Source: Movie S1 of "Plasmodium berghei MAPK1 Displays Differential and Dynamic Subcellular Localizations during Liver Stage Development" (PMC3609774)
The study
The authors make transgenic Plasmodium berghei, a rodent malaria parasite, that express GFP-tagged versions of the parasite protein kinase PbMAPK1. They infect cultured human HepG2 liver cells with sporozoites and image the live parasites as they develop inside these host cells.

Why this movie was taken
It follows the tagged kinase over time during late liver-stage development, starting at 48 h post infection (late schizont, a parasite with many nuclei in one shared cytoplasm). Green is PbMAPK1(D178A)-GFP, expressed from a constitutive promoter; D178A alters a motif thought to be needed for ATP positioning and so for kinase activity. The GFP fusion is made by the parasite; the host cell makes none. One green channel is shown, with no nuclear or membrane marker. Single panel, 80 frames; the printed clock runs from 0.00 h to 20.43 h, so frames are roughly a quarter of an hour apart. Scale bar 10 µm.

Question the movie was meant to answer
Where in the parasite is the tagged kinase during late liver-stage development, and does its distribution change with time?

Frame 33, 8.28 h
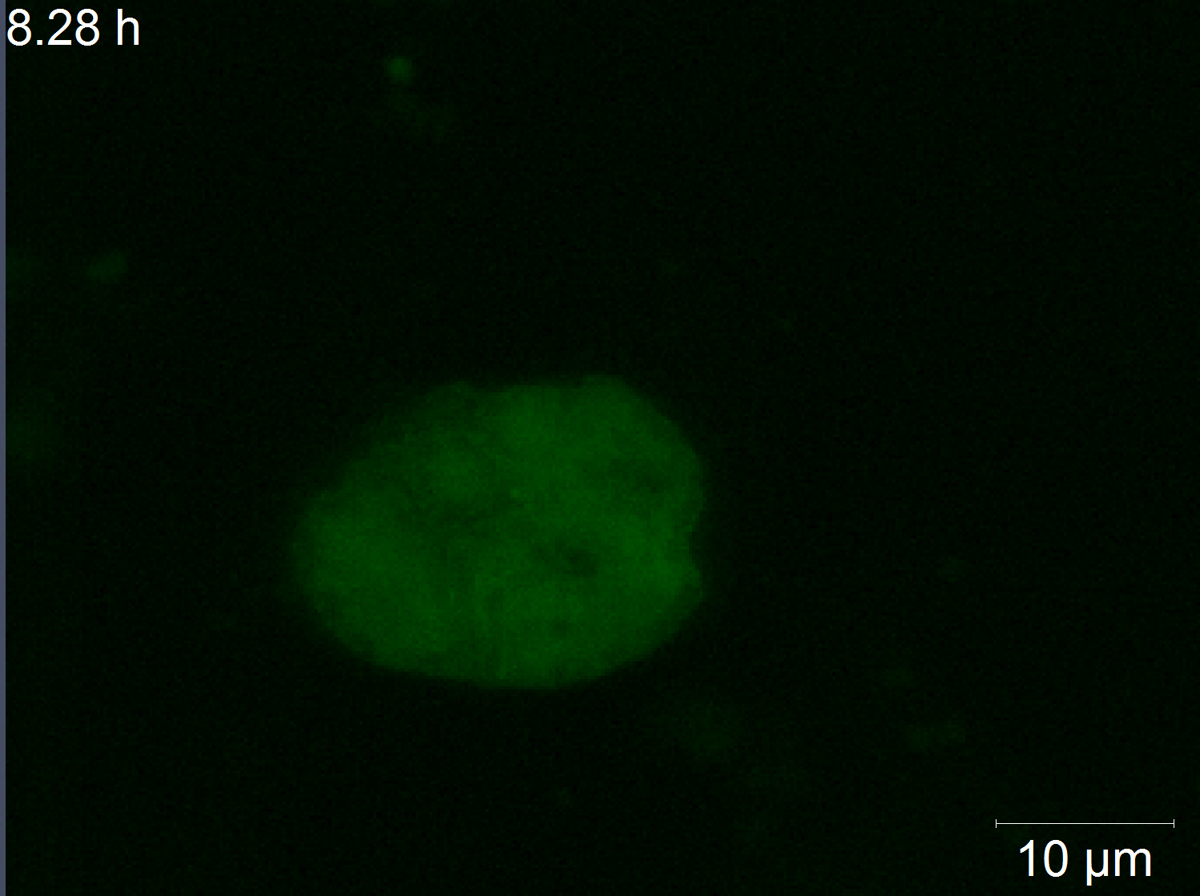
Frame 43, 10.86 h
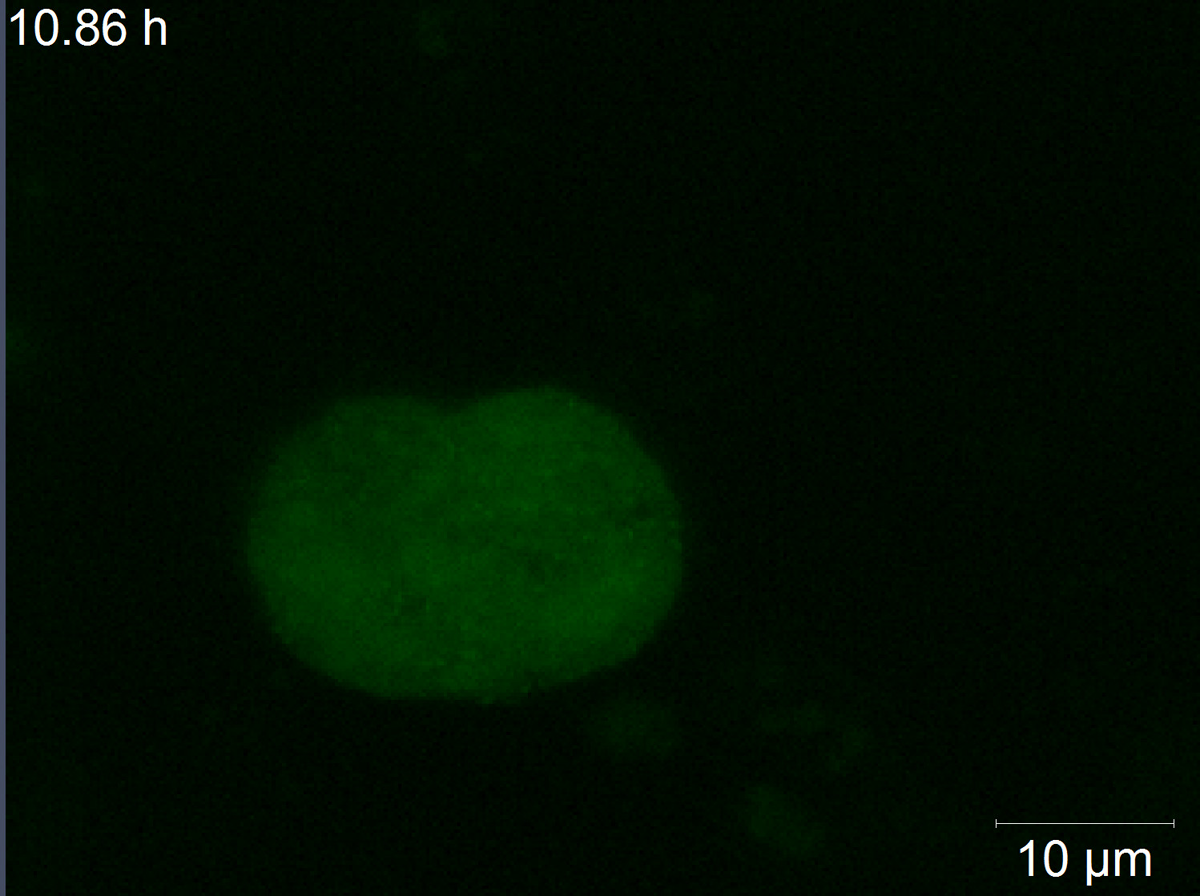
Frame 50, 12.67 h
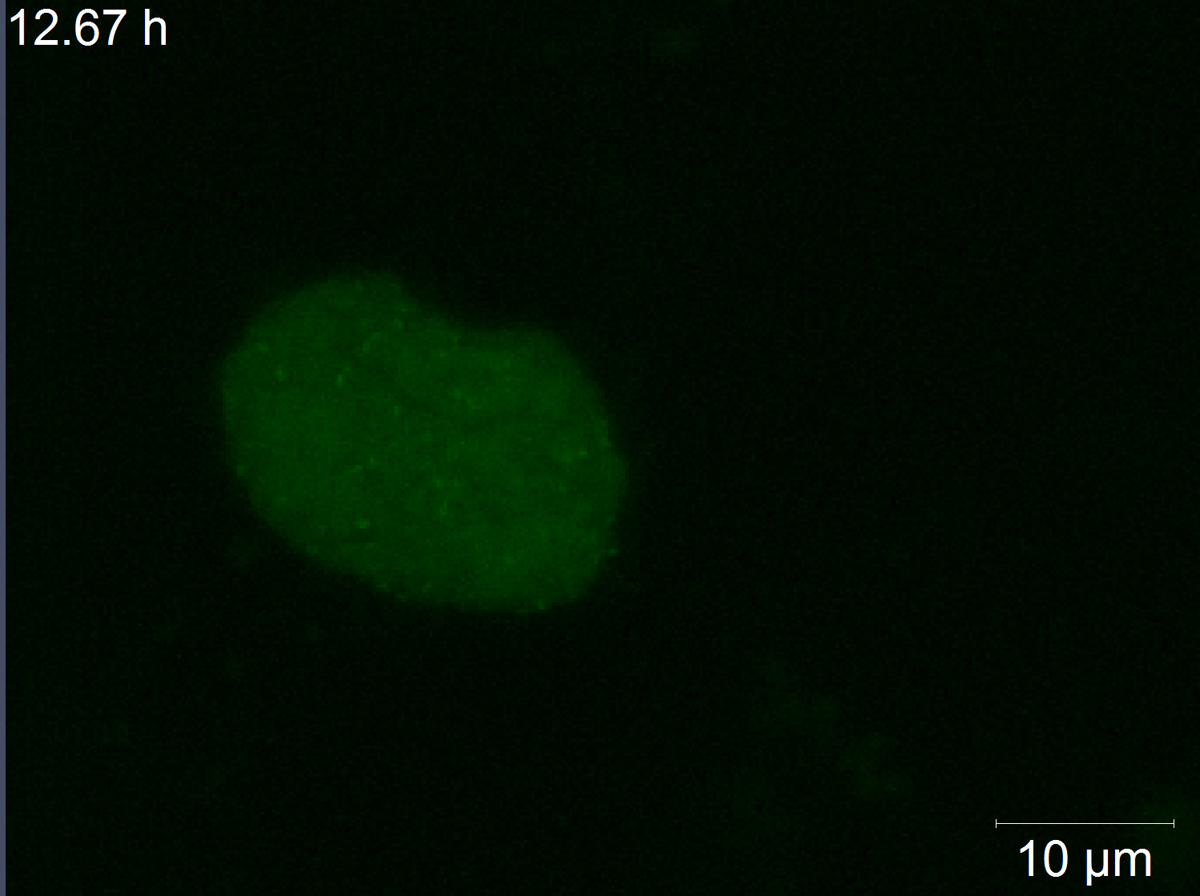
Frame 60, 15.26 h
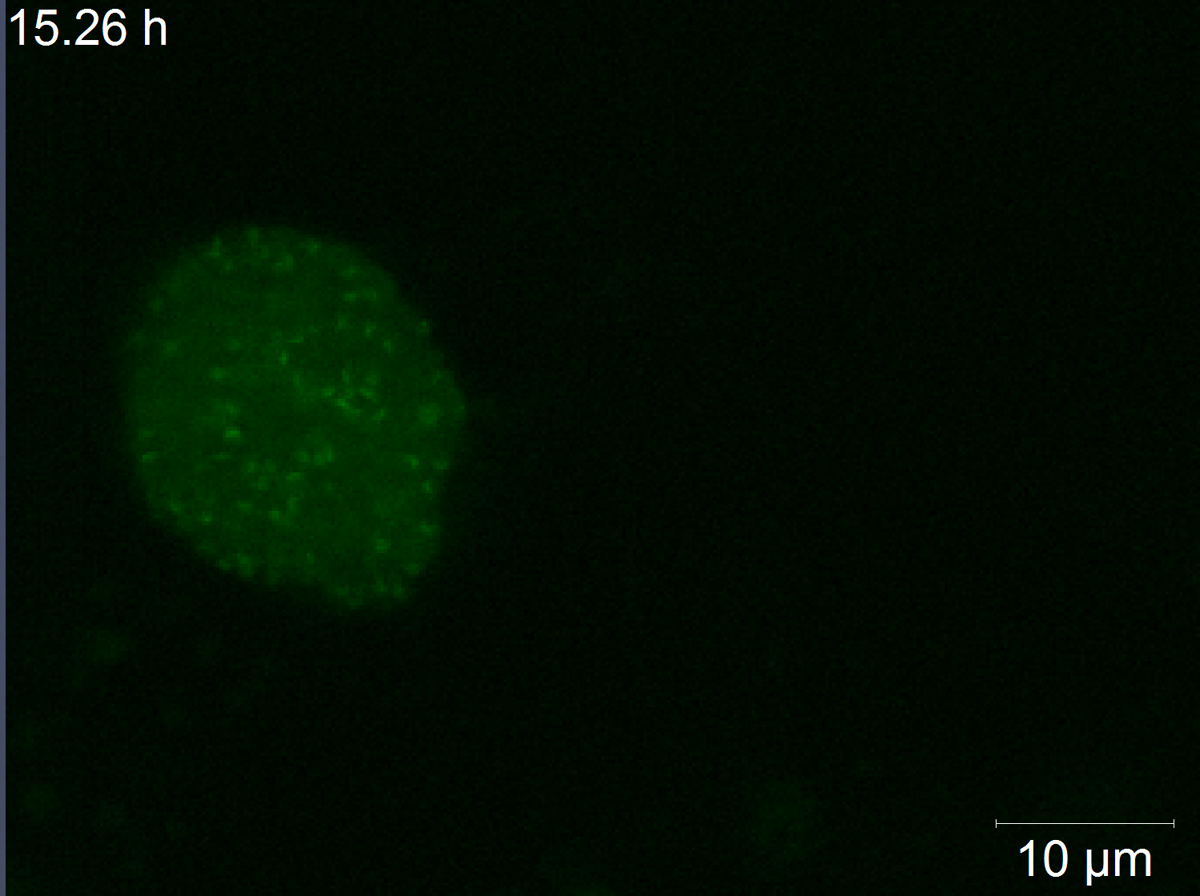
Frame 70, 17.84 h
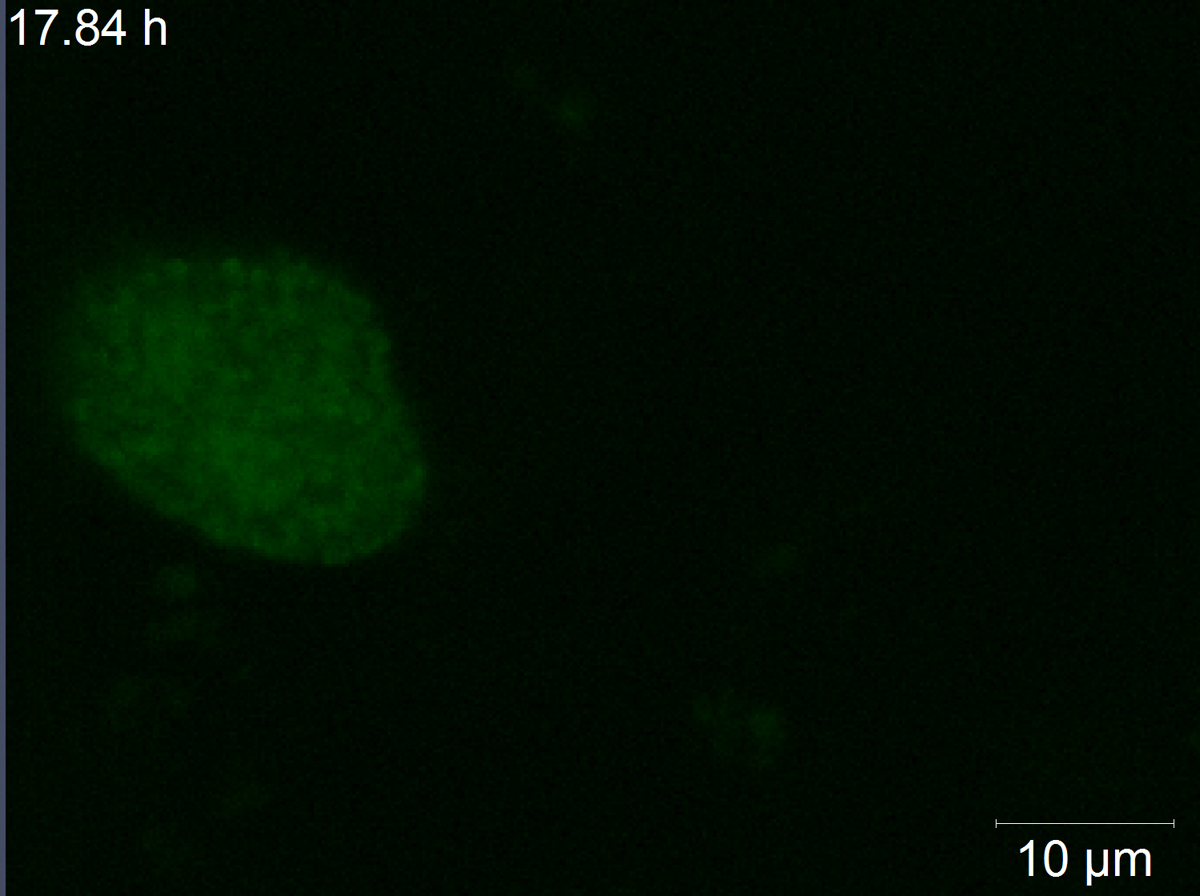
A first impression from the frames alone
Foci line curved borders around foci-free stretches about 8 µm wide, then reach a density that invites a one-per-nucleus test. From about 13 to 14.5 h the foci form rows running inward and curving around foci-free stretches. By 15.26 h the section is roughly 18 by 21 µm with about 60 foci, so on average about 5 square µm per focus, or a spacing near 2 µm. This is an estimate from one optical section. Inference: that spacing could match one site per nucleus lined up under the infolding membrane, such as a spindle-pole region or nascent inner membrane complex, but is sparser than one per later 1 µm bead in the plane. Apicoplast or Golgi pieces are alternatives.

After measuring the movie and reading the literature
Malaria kinase spots, about one per nucleus
As one liver-stage malaria parasite starts to divide into daughters, a tagged kinase gathers into dozens of small spots with some large empty patches at first, and the source paper had already counted about one spot per nucleus, beside the nuclei and the infolding membrane.

Late in the liver stage the malaria parasite is one large cell with many nuclei. Before making daughters its surface membrane folds inward, dividing it into lobes. The reader saw tagged kinase foci border lobe-like empty areas and proposed a one-per-nucleus test.

The key test, foci against nuclei and membrane, cannot be run on these movies because they carry only the green kinase. The authors ran the counting part on stained parasites.

The foci in the movie are real. In this one parasite they rise from 0-3 per section in frames 20-40 to 39 at frame 52 and 66 at frame 60, while the inverted image gives 0-4. At 4.7 µm2 per focus, the reader's density estimate is right.

The arrangement is only partly confirmed. Empty areas of 8-9 µm exceed random placement in 3 of 13 frames (52, 53, 55), but frame 55 failed in another run, so two are firm. Foci are in excess at the outer edge in 13 of 13 frames, but at p<0.05 in only 4. Rows are visible by eye in frames 52-57, yet a chain test that detects simulated arcs in 51 and 53 of 60 trials finds them in 1 of 13 frames. In Movie S2, another parasite, chains pass in 3 of 7 planes, gaps in 2 and edge excess in none, with an assumed scale. Lining of borders is thus brief and irregular at best.

The biological interpretation is nevertheless supported, by published data. The paper counts 1.0+/-0.2 structures per nucleus in eight parasites, shows them outside nuclei and sometimes ring-shaped, places them near nuclei and infolding membrane, and draws exactly this in Fig 7. Nuclei in Figs 6 and S6C leave clear areas, which could explain the gaps.

What the structure is remains untested. A nascent inner membrane complex or basal-complex ring, as described for BTP1 in blood-stage P. falciparum, is my inference from the rings and arcs in Figs 2D and 3. Spindle poles or divided organelles are not excluded. The papers searched did not name MAPK1 at the basal complex.

The only possible addition is order: borders first, interior later. The edge fraction falls only from 0.33 to 0.27 in one parasite in a drifting plane, so I give it 0.12. The finding re-reads a published result.

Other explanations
1. Spindle pole or centriolar plaque: about one per nucleus expected. Against: rings and elongated bars. Not tested by marker. About 0.15.
2. Apicoplast or Golgi pieces: possible once divided per daughter; no marker in the figures viewed. Against: ring form, transient recruitment from a diffuse pool. About 0.15.
3. Overexpression aggregates: against, because the endogenously tagged line shows a similar though very weak pattern (blood stage S1D also very weak). About 0.05. Remaining 0.1 is an unlisted structure.
4. For the empty stretches only: chance or focal-plane change. Not excluded; 10 of 13 frames do not beat random and frames are correlated. About 0.3.
5. Noise, saturation or compression as the source of foci: rejected for Movie S1.

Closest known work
Nearest: PMC3609774 (the source, opened): same movie and structures, one-per-nucleus ratio, membrane placement. Left as new: only the frame-by-frame spacing in one parasite.
PMC4760376 (passages read): BTP1-GFP marks a basal-complex ring on each forming merozoite in P. falciparum blood stages, linked to membrane invagination. Same one-ring-per-daughter logic; different protein, species and stage.
PMC11175456, PMC6522492 (word search inside): no match for MAPK. PMC10317984: only a cited MAPK-phosphatase title. PMC9293000: no match for MAPK1 in its text. Word searches of text do not cover data tables. Other papers in checks seen as openings only.

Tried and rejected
First detector lost edge foci and was replaced. Nearest-neighbour distance: no excess clustering over random in frames 50-62. Chain test: positive control passed (51/60, 53/60), real data 1 of 13 frames. Gap test: weak control (29/60, 34/60), real data 3 of 13. Movie S2: chains 3 of 7, gaps 2 of 7, edge 0 of 7. 3D count of Movie S2 rejected, as inverted peaks matched or exceeded real ones at low threshold. No named link of MAPK1 to the basal complex found.

